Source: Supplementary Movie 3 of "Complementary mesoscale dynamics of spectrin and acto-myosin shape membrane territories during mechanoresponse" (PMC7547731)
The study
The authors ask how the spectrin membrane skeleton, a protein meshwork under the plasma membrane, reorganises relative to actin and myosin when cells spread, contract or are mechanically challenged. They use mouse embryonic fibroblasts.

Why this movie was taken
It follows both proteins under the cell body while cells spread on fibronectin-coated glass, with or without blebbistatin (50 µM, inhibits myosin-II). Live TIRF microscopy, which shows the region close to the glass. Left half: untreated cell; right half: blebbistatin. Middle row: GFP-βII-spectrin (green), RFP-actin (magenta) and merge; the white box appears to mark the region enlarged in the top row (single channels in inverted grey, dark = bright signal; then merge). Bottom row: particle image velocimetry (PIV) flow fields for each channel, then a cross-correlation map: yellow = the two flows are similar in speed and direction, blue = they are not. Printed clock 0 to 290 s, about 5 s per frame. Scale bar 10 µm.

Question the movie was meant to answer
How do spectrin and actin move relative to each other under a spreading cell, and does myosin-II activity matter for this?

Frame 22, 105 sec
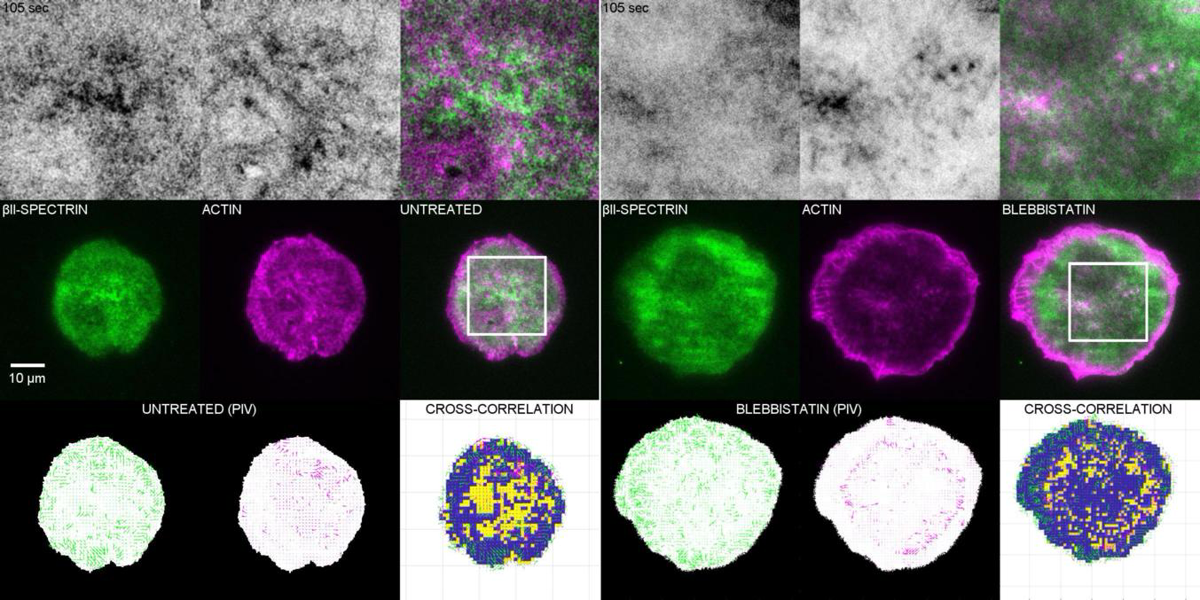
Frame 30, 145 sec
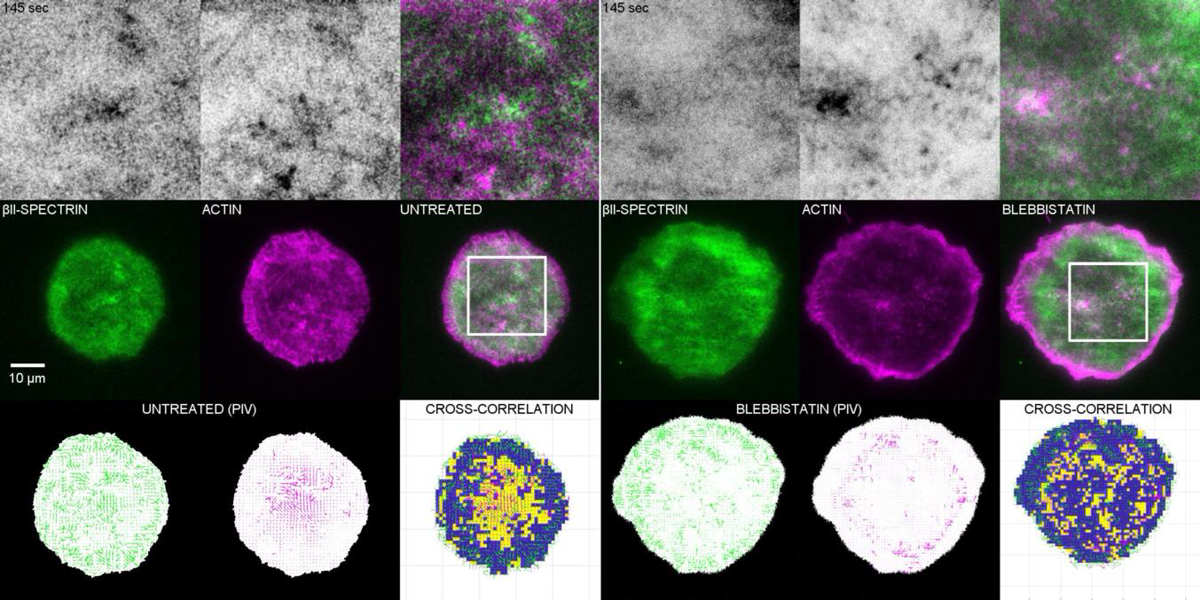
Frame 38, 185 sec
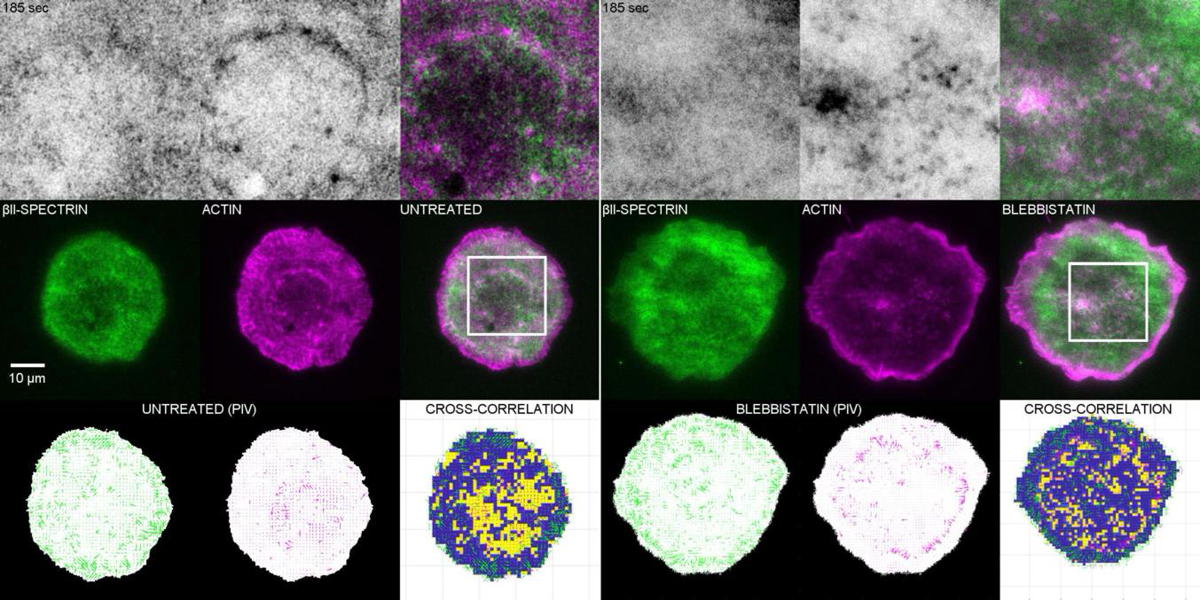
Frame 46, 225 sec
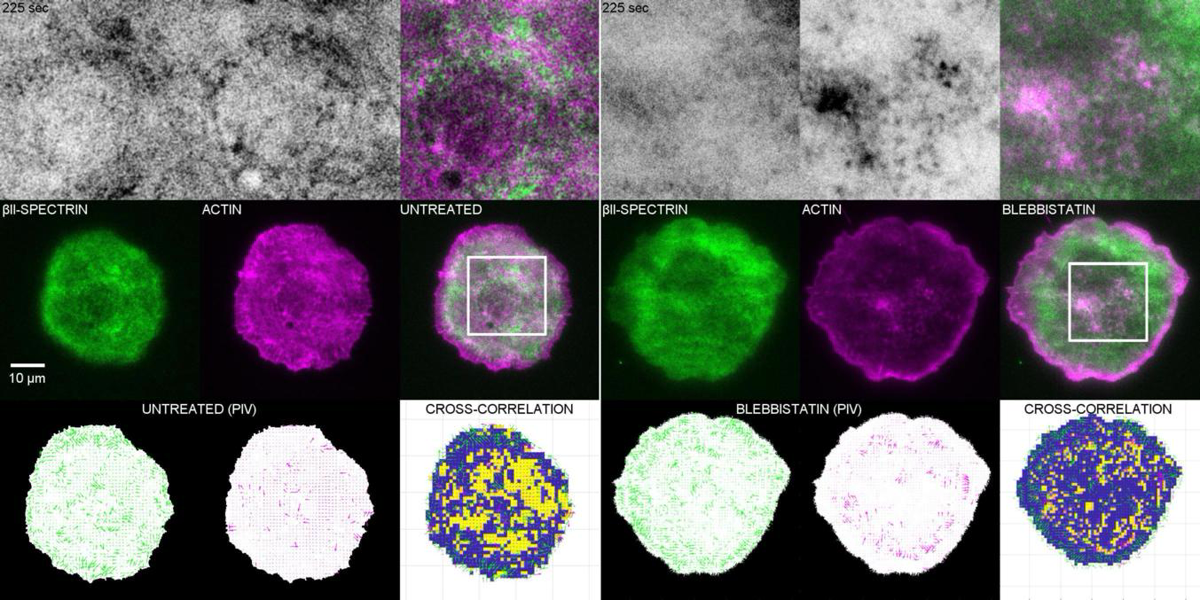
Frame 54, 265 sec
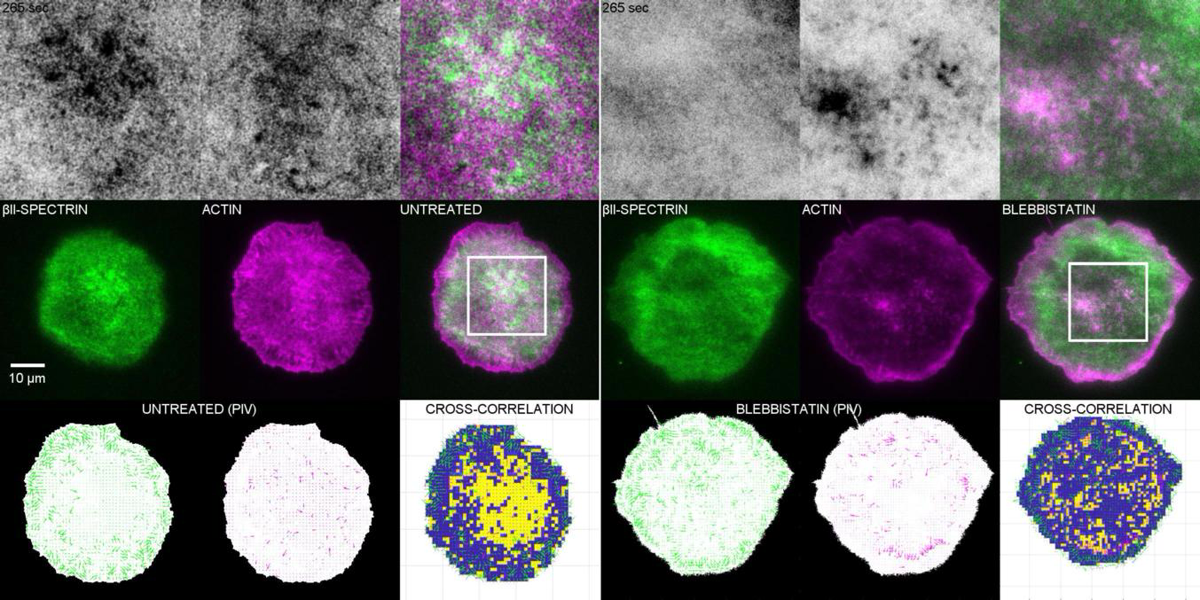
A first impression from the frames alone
The spectrin-actin cortex splits, clears inside a transient actin arc and refills in under two minutes. Frames show: spectrin clumps and actin nodes separate in opposite directions at 130-145 s. Both signals then drop beneath the centre, and a curved actin bundle borders the sparse zone by about 175-185 s. The arc fragments after about 205 s and the centre refills by about 240-245 s. Spectrin lies mostly along and outside the arc. Established: actomyosin cortex can rupture or pulse, and ventral actin waves can form rings. Inference: this could be a local, self-healing tear of a composite cortex, in which spectrin is evacuated with actin instead of staying as a membrane-bound backup. The blebbistatin cell shows nothing comparable. Partial lifting out of the TIRF zone or a passing ventral wave remains possible.

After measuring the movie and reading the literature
Cell cortex opens under centre, then refills
Under the centre of one spreading cell, the spectrin and actin layers part together, leave a dim patch about 13 to 15 micrometres wide edged by an actin arc, and refill within about a minute and a half, an event the authors already show in their Figure 4.

The tests that would settle the cause, a membrane dye, reflection imaging and photoconversion, do not exist for this cell, and the proxy test I ran leans partly against a tear.

What is seen, in one cell: beneath the centre of the untreated cell the spectrin mesh and the actin nodes pull apart between 135 and 160 s. The two halves of the cortex move in opposite directions, but spectrin and actin go together in each half, at 0.05-0.15 µm/s (five tracks). Central signal falls to 0.46 (spectrin) and 0.55 (actin) while the outer annulus stays nearly flat. Holes segmented separately reach about 130-168 µm² with overlap 0.65-0.76. An actin arc appears by 150-165 s, holds a radius of 8.3-8.9 µm and is fading at 225 s. Actin half-recovers at 218 s, spectrin at 231 s; the centre ends brighter than before.

The leading explanation, about even odds, is contraction of the ventral cortex opening a gap between nodes, then inward re-covering. Co-motion, the arc and actin's earlier return support it. Several measurements go against it or do not help. No surrounding zone gains spectrin, so sideways evacuation does not explain the loss. Both colours begin to fall together and dim by nearly one spatial factor (correlation 0.91 over 63 blocks, slope 1.03), with fine structure roughly kept and only one or two actin dots standing out in the hole. Local lifting of the membrane is therefore a strong rival, about 40%. A ventral wave is unlikely: the arc does not travel.

Repetition is weak: 1 of 3 wild-type untreated spreading cells and 0 of 2 blebbistatin cells, none in the 5 other movies opened. Myosin dependence of this event is thus untested here.

The source paper already shows it. Fig. 4a has this cell filled, cleared and refilled; Fig. 4b plots the gap with marks at 130, 215 and 285 s. The authors call it synchronous condensation and expansion, report that myosin-II inhibition prevented such remodelling, and put it into their Fig. 9 model. Supplementary Figs. 3 and 5 do not show it. The nearest other paper opened, by the same group, treats contractility-driven spectrin clusters. What remains as new is small: hole size, loss fractions, recovery order, and a caution about lifting. The observation is real and already published; the tear is untested.

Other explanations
1. Local lifting of the membrane out of the thin illuminated layer, alone or after contraction: about 40%. For: common dimming factor (0.91, slope 1.03), simultaneous fall (151 and 152 s), relative fine structure in the hole roughly kept (spectrin 0.07-0.08 before and during; actin 0.066-0.085 before, 0.061-0.065 during), no gain nearby, about half the signal left, a small round dark spot in the same region. Against: directed motion during the fall, actin recovering 13 s before spectrin, bright arc. Common dimming is also expected if one composite layer thins, so it does not decide.
2. Ventral Arp2/3 actin wave: about 7%. For: curved actin front; waves occur infrequently in primary MEFs. Against: the arc radius stays 8.3-8.9 µm through frame 44, and in U2OS cells blebbistatin enhanced the associated integrin waves.
3. Display, bleaching or global focus artefact: under 3%.

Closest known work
PMC7547731 (source, opened): same cell and event in Fig. 4a,b; left as new only hole area, loss fractions, the 13 s recovery order, the tear wording and the lift caveat. 
PMC11231315 (opened by keyword; nearest other paper): same group, adherent MEFs, spectrin clusters complementary to and driven by actomyosin, blebbistatin dissipates clusters; no central hole in spreading cells in the passages read. 
PMC7877910 (opened by keyword): myosin pulses reorganise ventral cortical actin into bundles, preferentially under the nucleus; no spectrin in the passages read. 
PMC3206032 (opened by keyword): ventral adhesive F-actin waves, propagating. 
PMC7710677 (abstract only): local contraction pulses from Rho signalling; no spectrin mentioned.

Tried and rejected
Global focus loss, bleaching, clipping (rejected). Spectrin and actin moving apart from each other (rejected). Lateral pile-up of missing spectrin (not found). Propagating wave (arc static through frame 44). Same event in Movie 1 by centre/annulus ratio (no shared dip and recovery). Movie 5 patch as a repeat: spectrin 0.53-0.63, actin 0.77-0.93 from frame 47, persistent and drifting, not the same. Separating lift from thinning by fine structure and common scaling: not decisive, leans to lift. Persisting sharp dots as evidence against lift: only 1-2 per frame, withdrawn as strong support.

